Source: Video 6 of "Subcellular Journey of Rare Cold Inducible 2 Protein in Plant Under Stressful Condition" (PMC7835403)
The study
RCI2 (rare cold inducible 2) proteins are very small, hydrophobic proteins with two predicted membrane-spanning segments; their genes respond to salt, cold and drought. The authors review what is known about them and add movies of RCI2 proteins from the oil crop camelina (Camelina sativa, hence "Cs"), made transiently in tobacco leaf cells.

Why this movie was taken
It is one of six movies, each apparently showing a different camelina RCI2 protein. By the order in the text this one should be CsRCI2G, a protein whose Arabidopsis counterpart has a water-loving C-terminal tail, but no caption or label confirms this. Green is the fluorescent protein fused to RCI2 (GFP or YFP; which one is not stated). It is a single-panel fluorescence movie, 15 frames of 512 by 512 pixels. No stress or drug treatment is mentioned. Frame interval and scale are not given, and no clock or scale bar is visible in the frames seen.

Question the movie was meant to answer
Where in the leaf cells is the tagged RCI2 protein found, and does its distribution change over time?

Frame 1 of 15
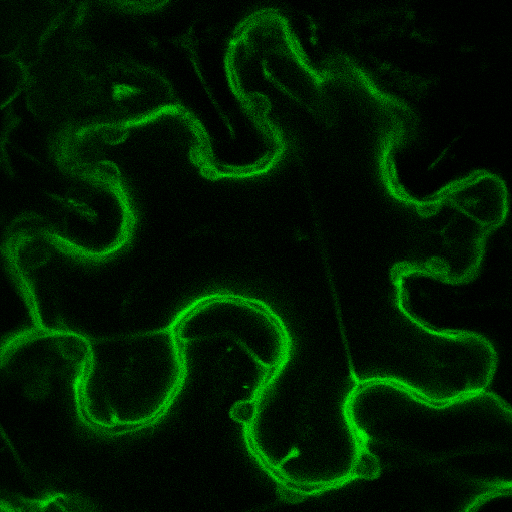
These are epidermal pavement cells of a tobacco leaf, interlocked like jigsaw pieces. In each, a huge central vacuole presses the cytoplasm into a thin layer against the plasma membrane and wall. Strands of cytoplasm, sheathed in vacuolar membrane (tonoplast), cross the vacuole; in living leaf cells, actin and myosin move ER and organelles along them. RCI2 proteins are tiny two-pass membrane proteins, generally inserted at the ER and, for many family members, sent on to the plasma membrane. The movie asks where this tagged one, probably CsRCI2G, resides and whether it moves.

The protein is now concentrated at the cell edges and largely absent from the vacuole lumen. Many borders are paired lines, as expected if neighbouring cells both express it and their membranes flank an unlabelled wall. Plasma membrane cannot be the only site, though: the protein also marks thin strands crossing the vacuoles, a knobbed projection, a few specks, and hollow rings bulging inward from the periphery. The rings may be tonoplast or ER draped over plastids, or vacuolar bulbs; without chlorophyll or membrane markers I can't decide. Tonoplast, ER and thin cytoplasm remain candidates for the internal pool. The continuous strands suggest intact cells, but one frame cannot show streaming.

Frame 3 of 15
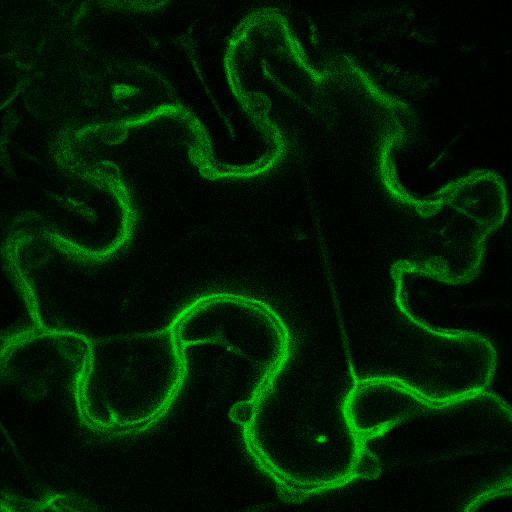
The cells are alive and rearranging their cytoplasm, and the internal RCI2 pool moves with it while the pool at the cell edges stays put. Along the lower border, a labelled mass that lay flat against the edge first swells into the cell, then draws out into a tapering strand across the mouth of a lobe. In the neighbouring cell's lobe, the strand rooted on one side fades while the opposite one strengthens and gains a small triangular node; the new layout runs through a speck that was already there, beside the old strand, and has not moved. The knobbed projection loses its visible stalk by the next frame, and its head travels inward across the central cell's lobe, by most of a ring's diameter in the first step and about half of one in the second. It may be a small organelle being carried, or a strand sweeping sideways and cut across by the optical section.

Actin and myosin probably drive this, pulling ER-rich cytoplasm into strands, though strands swinging into focus would look similar. Steady borders and rings argue against whole-sample drift. Such mobility fits ER or tonoplast around moving cytoplasm better than plasma membrane, without deciding between them.

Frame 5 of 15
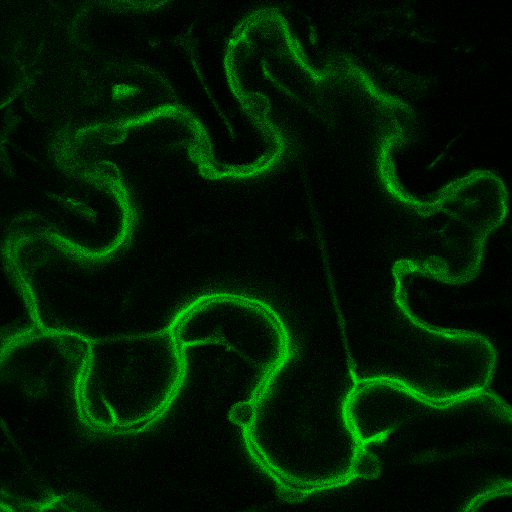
The cells keep remodelling their cytoplasmic strands, and the internal RCI2 pool follows, while the paired borders and most of the rings hold their places. The strand across the lobe mouth loses most of its faint outer reach in two steps and ends as a short, bright spur. Its root slides a little along the edge toward the neighbouring ring, so the strand is probably retracting or tilting out of the optical section. In the central cell's left lobe a short spike lengthens inward from the edge; in its right-hand lobe a strand that had crossed the lobe dims and largely leaves its place. The long strand's foot thickens in the last frame, with a fainter swelling higher up, perhaps as cytoplasm collects there.

The isolated spot keeps going, covering nearly a ring's diameter in one step to reach the opposite edge of the lobe from the one it projected from, then is gone. Crossing about half the lobe in three steps suits an organelle carried on a track or a strand sweeping through the vacuole. It could then have joined the edge cytoplasm or left the focal plane, and I saw no fusion. Such directed travel and sliding strand roots fit actin-myosin-driven movement, with no net shift of RCI2 between edge and interior.

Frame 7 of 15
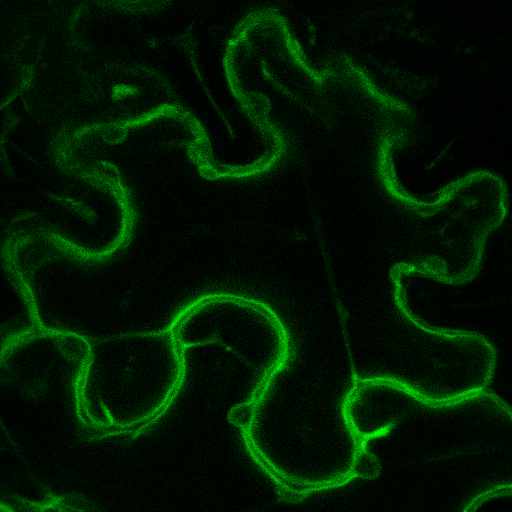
The cells are carrying material along their transvacuolar strands, and the RCI2 label shows it travelling. A discrete bulge stands on the long strand and moves up it, away from the edge, while the foot that had thickened becomes slim. That fits an organelle or parcel of cytoplasm hauled by myosin along actin, with labelled membrane around it. The thickened foot is its likely source, although a fainter swelling already lay higher on the strand, so I cannot be certain which one became the bulge.

The spur did not keep retracting as I suggested: it briefly opens around an unlabelled core, then closes into a thicker, brighter finger. The core could be an organelle excluding the label or a pocket of vacuole between two strands. The finger's root slips farther toward the neighbouring ring as the core opens, then springs back as it closes, so its attachment is loose. In the neighbouring cell's lobe, the triangular node narrows, as strands under tension may do, and in the cell beneath the central cell's left lobe a faint labelled line peels partly off the border. The paired edges stay put, so RCI2 shows no net redistribution.

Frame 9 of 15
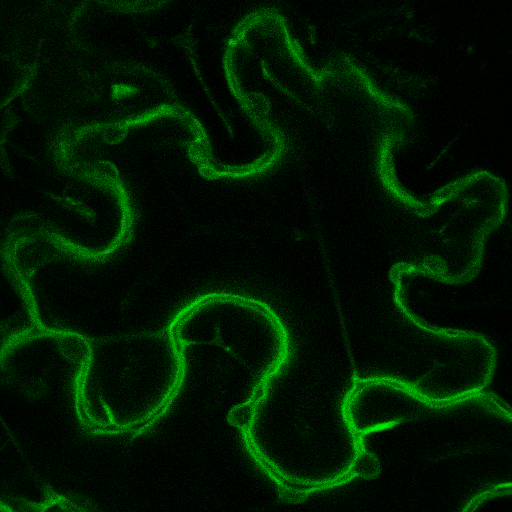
The cells keep streaming and re-tensioning their strands, and the labelled membranes go along. The bulge on the long strand climbs farther from the edge and fades, then is no longer distinct; it may have travelled on, flattened into the strand or left focus. The short finger stretches into a longer, straighter, tapered strand as its root slides away from the neighbouring ring, as expected if actin bundles and myosin pull it taut. The kink in the neighbouring cell's lobe sprouts a side arm and becomes a three-way junction, while a faint new strand appears from the central cell's lower border, either growing or tilting into focus.

Near the neck below the lobe, the paired border opens into a small loop. Turgor normally holds plasma membrane against the wall, so a lifting line is probably tonoplast or ER around local cytoplasm. Not every paired line I assigned to two plasma membranes need be that. I see no net RCI2 shift between edge and interior.

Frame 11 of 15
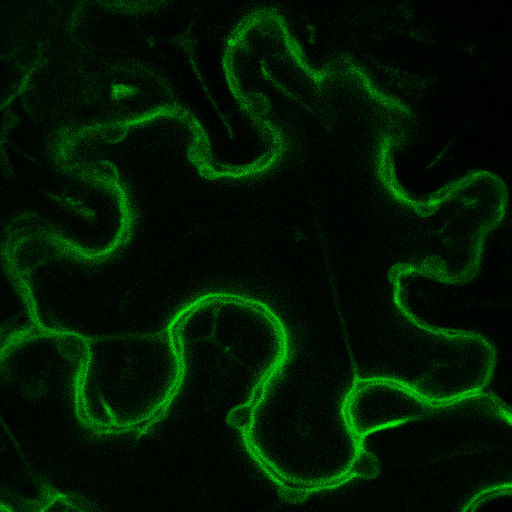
The cells continue to pull their cytoplasm into longer, thinner strands, and the RCI2-labelled membrane stretches with it. The strand across the lobe mouth lengthens, slims and bows slightly, mostly in the second step, its faint tip approaching the opposite border. Actin-myosin tension drawing membrane along the strand would explain this, as would more of it entering focus. In the neighbouring cell's lobe, the side arm of the three-way junction extends to the crown of the lobe, apparently gaining a new anchor, while the older arm toward the side wall weakens. The faint strand from the central cell's lower border weakens but is still there. The long strand, now without visible cargo, goes on dimming more than the cell edges do, so it is probably losing labelled membrane or slipping out of the section. The small loop in the border near the neck draws out into a longer, narrower gap.

The rings keep their shape, with bright rims and dim centres, beside all this movement. Vacuolar bulbs are usually highly mobile (PMC4411111), so their stillness favours membrane draped over stationary bodies such as plastids, without proving it. The cell edges keep their label, with no net redistribution.

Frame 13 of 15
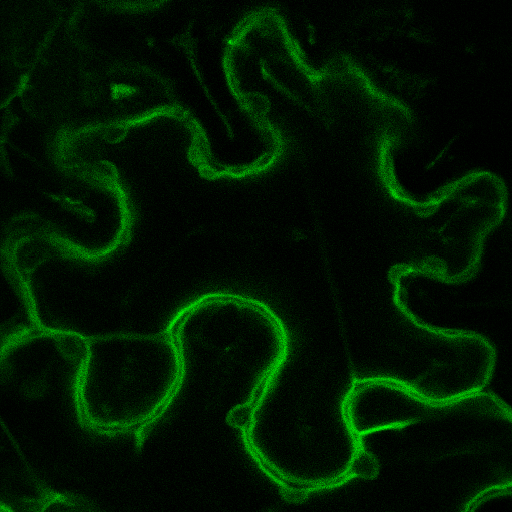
The cells are taking down some transvacuolar strands while raising others, so the RCI2-labelled internal membrane changes layout within a frame or two. In the neighbouring cell's lobe, the three-way junction comes apart: its arm toward the neck dims first, then the arm to the crown and the rest disappear, leaving a slight bump near the crown and the speck that lay beside the junction. The new anchor I inferred was therefore short-lived. The spike in the central cell's left lobe shortens, then vanishes, while a spur from the same border grows in both steps into the cell beneath. In the neighbouring cell beyond the central cell's upper left side, a strand extends well past its former tip in one step and holds there.

Because the speck, rings and lobe-mouth strand stay in view, whole-sample focus drift is unlikely; strands probably detached, merged with edge cytoplasm or swung out of the section. The lobe-mouth strand loses its bow and becomes straight, with a thicker outer part, as if under tension and perhaps carrying cytoplasm outward. The edge pool holds its place.

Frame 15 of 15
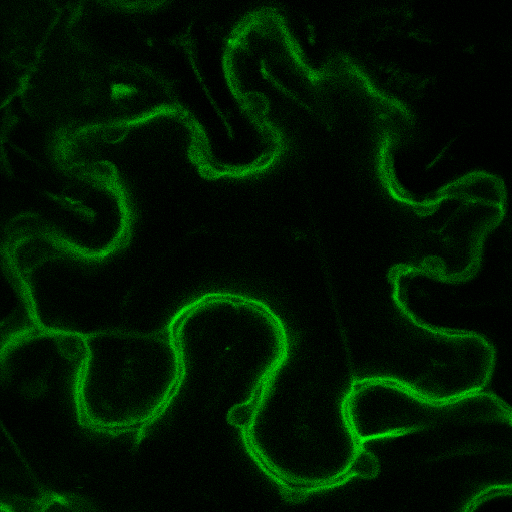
The cells are still remodelling their strands as the movie ends, and internal RCI2 membrane follows. The lobe-mouth strand's root slides back toward the neighbouring ring in both steps, by about a quarter of the ring's diameter, so the attachment is mobile in both directions. Its outer thickening spreads into a dimmer, longer, slightly frayed end, probably because bundled membranes separate, cargo moves on or the end tilts out of focus. In the central cell's right-hand lobe, a faint line becomes a clear strand reaching the side wall, while the strand across the left lobe's neck dims and the spur below that lobe weakens after its earlier growth.

Across the movie, RCI2 keeps a strong edge pool in fixed position, consistent with plasma membrane, plus a smaller mobile pool in strands and rings, probably ER or tonoplast. The edges lose about 15% of their brightness, but the dark vacuole areas fall equally, so this is probably bleaching or a drop in detection rather than RCI2 leaving. Strand layout changes, but I see no net transfer between the pools; markers would be needed to name the internal membrane.

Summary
Tobacco epidermal cells keep their cytoplasm in a thin layer around a large vacuole, with strands of cytoplasm crossing it. The tagged RCI2 marks the cell edges strongly and the strands, rings and specks more weakly (frame 1). The edge pool holds its place throughout, while the internal pool follows the moving cytoplasm, probably driven by actin and myosin. From frames 1 to 5, cytoplasm flat against the lower border draws out into a strand, and a labelled spot leaves one edge of the central cell's lobe and reaches the opposite edge by frame 4. A bulge travels up the long strand in frames 6 to 8; that strand then dims to about half its first-frame strength relative to the edges. The lobe-mouth strand lengthens by frames 9 to 11, while its root slides back and forth along the edge. In the neighbouring cell's lobe, a three-way junction forms by frame 9, reaches the lobe's crown by frame 11 and is gone by frame 13. Some apparent growth or loss may be strands crossing the focal plane. The frame interval is unknown, so I cannot give speeds.

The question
The movie answers this partly. Tagged RCI2 lies mainly at the cell edges in every frame, often as paired lines, consistent with plasma membrane in adjoining cells. In other work most Arabidopsis RCI2 proteins tested reach the plasma membrane, with one family member also on internal membranes (PMC6288971). Here a smaller pool lies in strands and rings (frames 1, 5, 11 and 15), so plasma membrane is unlikely to be its only site. The small loop opening from a border in frames 8 and 9 suggests that some edge signal may be tonoplast or ER. The internal pool changes layout repeatedly (compare frames 1, 5, 9 and 15), but I see no net transfer between edge and interior: edges and background both dim by about 15%, probably from bleaching. Without membrane markers, the internal compartment stays unnamed, and high transient expression could enlarge it. The protein's identity as CsRCI2G is also unconfirmed.

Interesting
First, most labelled rings stay at the periphery, with dim centres, while nearby strands move; the ring beside the lobe-mouth strand persists from frame 1 to 15. They could be membrane around plastids or vacuolar bulbs, though bulbs are usually highly mobile (PMC4411111). I am confident they persist, unsure what they are. Chlorophyll autofluorescence, a tonoplast marker and z-stacks would distinguish these.

Second, the lobe-mouth strand's root slides toward that ring by frame 6, away again by frame 9 and back toward it by frame 15, over about half the ring's diameter, so the attachment may ride on cortical actin rather than a fixed anchor. The sliding is fairly clear, though a tilting strand could mimic it. Imaging actin alongside RCI2, with latrunculin B or myosin inhibition, would test this.

Third, the speck beside the junction is there in frame 1, before the strand runs through it, and still there in frame 15 after the strands have gone, without moving. It may be a tethered organelle, a fixed anchor point or a protein aggregate; a strand seen end-on is less likely, and my confidence is low. Fast z-stacks with Golgi, endosome and peroxisome markers would help.

